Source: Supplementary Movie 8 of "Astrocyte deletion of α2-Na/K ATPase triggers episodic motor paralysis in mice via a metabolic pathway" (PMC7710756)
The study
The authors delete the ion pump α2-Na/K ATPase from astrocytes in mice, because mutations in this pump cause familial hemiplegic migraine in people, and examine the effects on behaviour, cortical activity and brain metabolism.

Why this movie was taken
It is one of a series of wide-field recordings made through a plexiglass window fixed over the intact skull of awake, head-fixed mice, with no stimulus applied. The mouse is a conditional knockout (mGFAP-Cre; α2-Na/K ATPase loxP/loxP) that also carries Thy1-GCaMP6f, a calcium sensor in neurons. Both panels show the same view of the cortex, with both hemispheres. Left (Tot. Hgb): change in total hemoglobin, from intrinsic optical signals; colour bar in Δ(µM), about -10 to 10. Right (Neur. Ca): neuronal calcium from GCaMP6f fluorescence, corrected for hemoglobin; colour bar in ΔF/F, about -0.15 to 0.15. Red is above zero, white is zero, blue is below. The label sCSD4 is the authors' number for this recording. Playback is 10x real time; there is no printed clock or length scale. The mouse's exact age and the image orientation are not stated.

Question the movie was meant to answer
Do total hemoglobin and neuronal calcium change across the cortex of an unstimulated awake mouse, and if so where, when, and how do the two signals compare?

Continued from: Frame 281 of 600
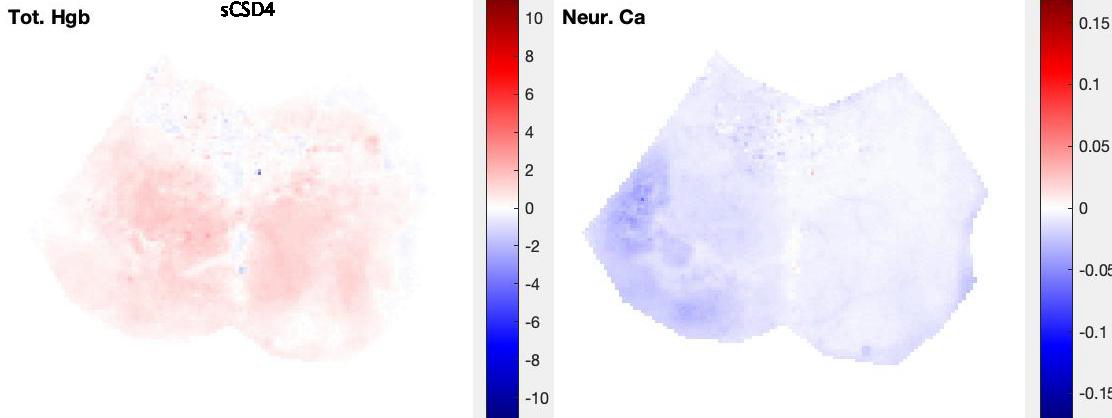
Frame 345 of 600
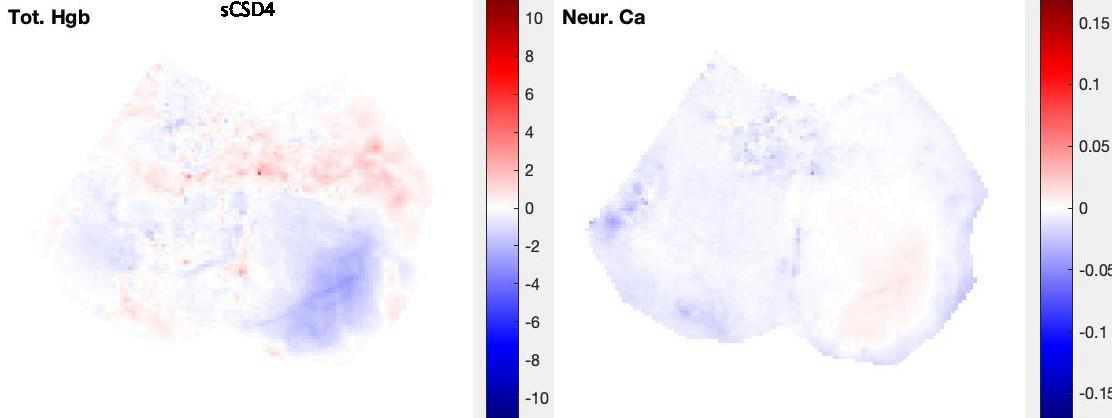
The main event is an abrupt loss of blood volume, deepest in the opposite hemisphere. Its hemoglobin first dips to about -1 µM in one lateral corner. Within a single frame it then falls over a much wider region, reaching about -2 to -3 µM along a vessel-like pattern. The wave side loses its mild filling within the same few frames, so a systemic change or the animal moving probably adds to a regional constriction. Blood volume then rises to about +1 to 2 µM toward the end of the cortex where the wave began, on both sides, so vessels are not all responding alike.

Calcium inside the deficit rises only about 0.005-0.01 ΔF/F, in the same frame and the same shape and without a travelling front. Imperfect correction is likelier than a second depolarization, though weak local activity remains possible.

On the wave side, lateral calcium first creeps from about -0.03 to -0.015, then jumps by about 0.006 in the very frames of the vascular drop. That step is largely a correction error. The slower creep is what calcium at rest would show on a trend-corrected baseline, so neither part demonstrates firing returning.

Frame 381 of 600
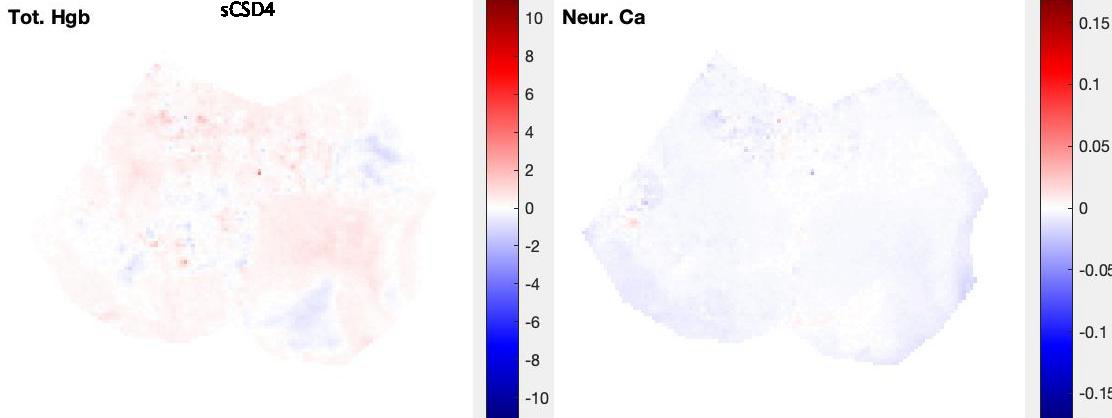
The opposite hemisphere's constricted vessels are relaxing. Their hemoglobin deficit shrinks from its borders inward, from about -2.5 µM to less than -1, and adjoining vessels refill to about +1. The faint calcium rise inside it shrinks in step and vanishes without spreading, strengthening the case for imperfect correction over a second depolarization. That makes this a brief regional constriction of unknown cause.

Elsewhere, blood volume rises on both sides to about +1 to 2 µM and then falls back toward zero. On the wave side, calcium at the far and lateral margins dips by about 0.003 ΔF/F as hemoglobin rises and recovers as it falls, so these margins also carry a correction error.

Beneath that, wave-side calcium differs little from the opposite side, both within about 0.01 of zero. A small lateral focus near -0.02 or below fades by the end, and no front appears. These small shifts do not reveal whether neurons are firing more or less than before.

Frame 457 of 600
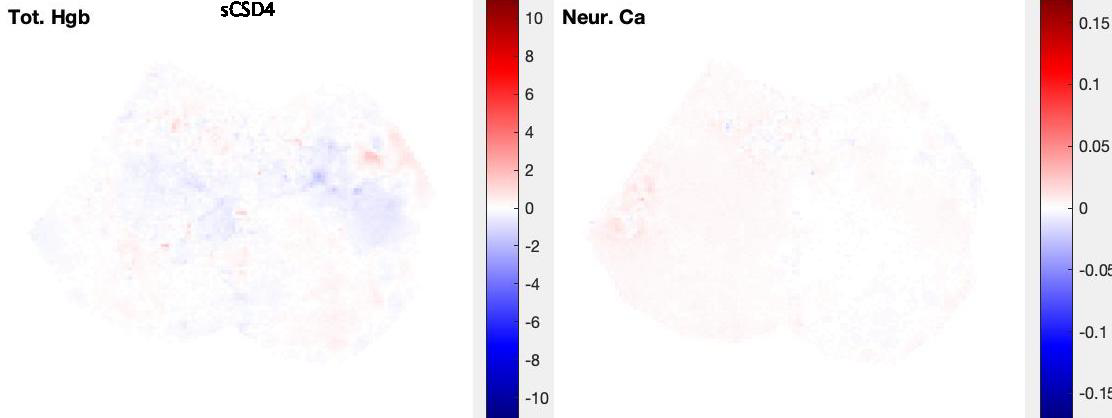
Resting vascular fluctuations now dominate both sides, with no wave and little neuronal change. The opposite hemisphere's constricted patch refills, and blood volume around it sits near +1 µM while calcium there stays slightly negative. Vessels along the midline and margins then briefly lose blood and refill. As midline hemoglobin falls, a faint calcium strip mirrors it and vanishes with it, again pointing to imperfect correction. Finally, hemoglobin falls on both sides to near zero, with local deficits of about -1 µM, which suggests systemic control with regional differences in vessel tone.

Wave-side calcium drifts up from about -0.003 to +0.005 ΔF/F. The drift is steady, in place and close to a straight line through all these vascular swings, so hemoglobin error does not explain it. It fits a tilt left by trend removal as well as it fits a biological rise, and it is far smaller than the depolarization, so it cannot be read as restored firing.

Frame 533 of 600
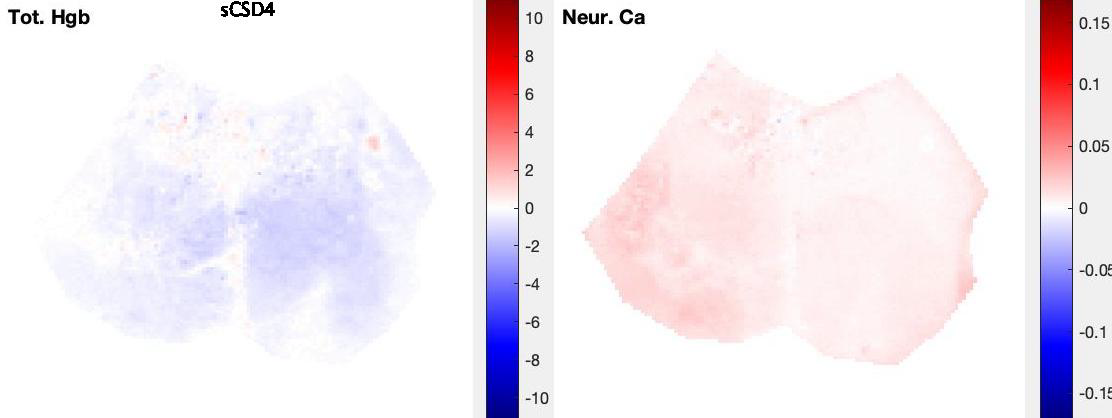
Blood volume falls in repeated episodes on both sides while calcium shows only a slow drift. Total hemoglobin first drops about 0.5 µM everywhere and rebounds. Part of the opposite mid-hemisphere then empties to about -3 µM and largely refills within several frames, a focal constriction with no counterpart on the wave side. Next, both hemispheres sink together to about -1 µM, recover almost to zero, and drop again quickly at the end. One end of the opposite hemisphere stays filled by up to 1 µM through much of this. The mix suggests systemic control plus regional vessel tone.

Calcium rises by about 0.005-0.007 ΔF/F inside the focal deficit as it forms and falls back as it refills, and steps up on both sides with the shared drop, so imperfect correction contributes everywhere.

Wave-side calcium otherwise climbs steadily and in place, to about 0.01 and about 0.02 along the lateral margin, without a front. It rises fastest where the early wave signal was largest. A straight-line trend removed from a recording that opens with a wave would leave that tilt, so higher firing or resting calcium need not be invoked.

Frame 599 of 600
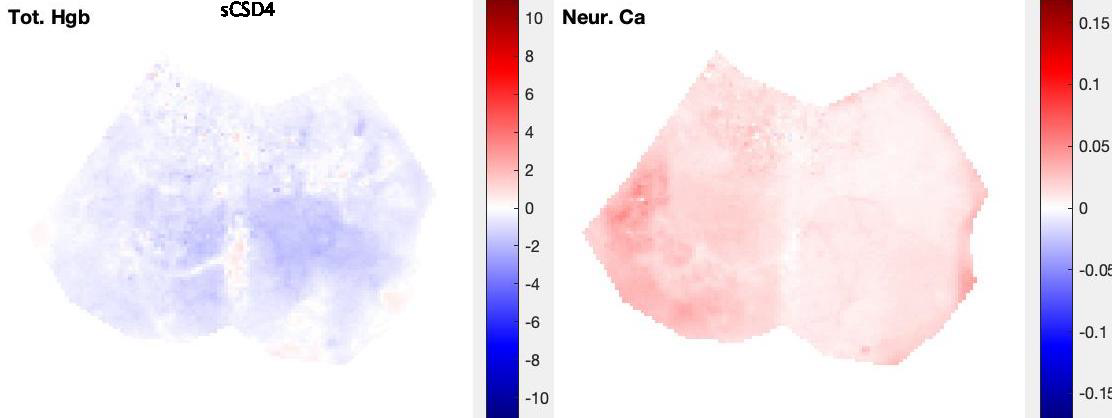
The recording ends without a second depolarization. Wave-side calcium reaches about 0.015-0.02 ΔF/F, and about 0.035, locally up to 0.05, along the lateral margin. It brightens in place and along a nearly straight line, without the travelling front that marked the depolarization. The gain is largest in the tissue that responded most to the wave, and everywhere in proportion to that early response. Trend removal over the whole recording would leave exactly this tilt, and it would differ between hemispheres because only one had the wave. A rebound in firing is therefore unproven, though a small one could hide beneath the tilt.

Blood volume stays low on both sides and then falls again by about 0.5 µM near the end. Total hemoglobin in the opposite mid-hemisphere sits near -1 µM before reaching about -1.5 to -2, while the wave side ends near -1, lower medially. Midline vessels instead fill slightly, so tone varies regionally within a shared decline. Calcium steps up faintly on both sides in the frames of that last drop, which is probably imperfect correction.

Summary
Neurons, astrocytes and vessels normally work together: astrocytes clear K+ and glutamate released by firing, and vessels adjust blood volume. Here the astrocytes lack α2-Na/K ATPase. A wave of raised neuronal calcium, already under way at frame 1, crosses one hemisphere as a nearly straight front, reaches the far margin at about frames 41-46 and never clearly invades the other. Its speed is near 6 mm/min if the two hemispheres span about 10 mm and a frame lasts about a second, as the time axis of a companion recording indicates. That one-sided pace fits spreading depolarization.

Vessels respond in phases. Total hemoglobin dips near the front, rises to about 6 µM behind it (frames 24-29), then falls to about -7 µM (frame 69), probably through post-wave constriction. The deficit bottoms out roughly in the order of the wave (frames 55 to 103), eases through frames 105-129 and is gone by about 160-170. Calcium declines slowly after the wave and levels off by about frames 190-240. Shared hemoglobin swings throughout suggest systemic influences.

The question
Yes, both signals change without a stimulus, and the movie shows this clearly. Calcium rises as a travelling front in one hemisphere (frames 1-46) and then subsides. Hemoglobin changes on both sides, but the sequence of dip, rise and deep deficit follows the wave's path. Blood volume does not simply mirror calcium: it can fall while calcium is raised (frame 11) and go through a deep deficit and recovery while calcium only declines smoothly (frames 69-129).

The answer is partial in three ways. Onset precedes frame 1. Each spot's values have zero average and zero straight-line trend over the recording, so the calcium values below zero (about frames 105-400) and the later climb to 0.02-0.05 ΔF/F do not show depressed firing or rebound; a large early rise treated this way would produce both. The same treatment makes slow hemoglobin levels uncertain, though not its quick changes. Finally, one recording without a control or electrical measurement cannot show that pump loss caused the wave.

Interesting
1. The hemoglobin dip at and slightly ahead of the calcium front (frames 11-39) could mean K+-driven constriction. It adds only about 0.3-1 µM to a level that was already low in mid-hemisphere, so I am moderately confident in the dip but not its cause. Imaging arteriole diameter with extracellular K+ electrodes, in knockout and control mice, would test it.

2. Calcium stays raised far longer than the front takes to pass, and takes roughly two to three minutes to level off, last at the far margin. Slow ionic recovery without the astrocytic pump is possible, but so are pH effects and trend removal. Untreated fluorescence with a pre-wave baseline, and electrode recordings in knockout and control mice, would separate these and show whether firing is really depressed afterwards.

3. The opposite hemisphere loses up to 3 µM regionally (frames 330-350, and again briefly near frame 496), with matching faint calcium rises that fade with the deficits. These are probably regional constrictions with imperfect hemoglobin correction; whether the earlier wave contributed is unknown. Repeated recordings with and without waves, including GFP-only mice, arteriole imaging, and pupil and blood-pressure monitoring, would test this.

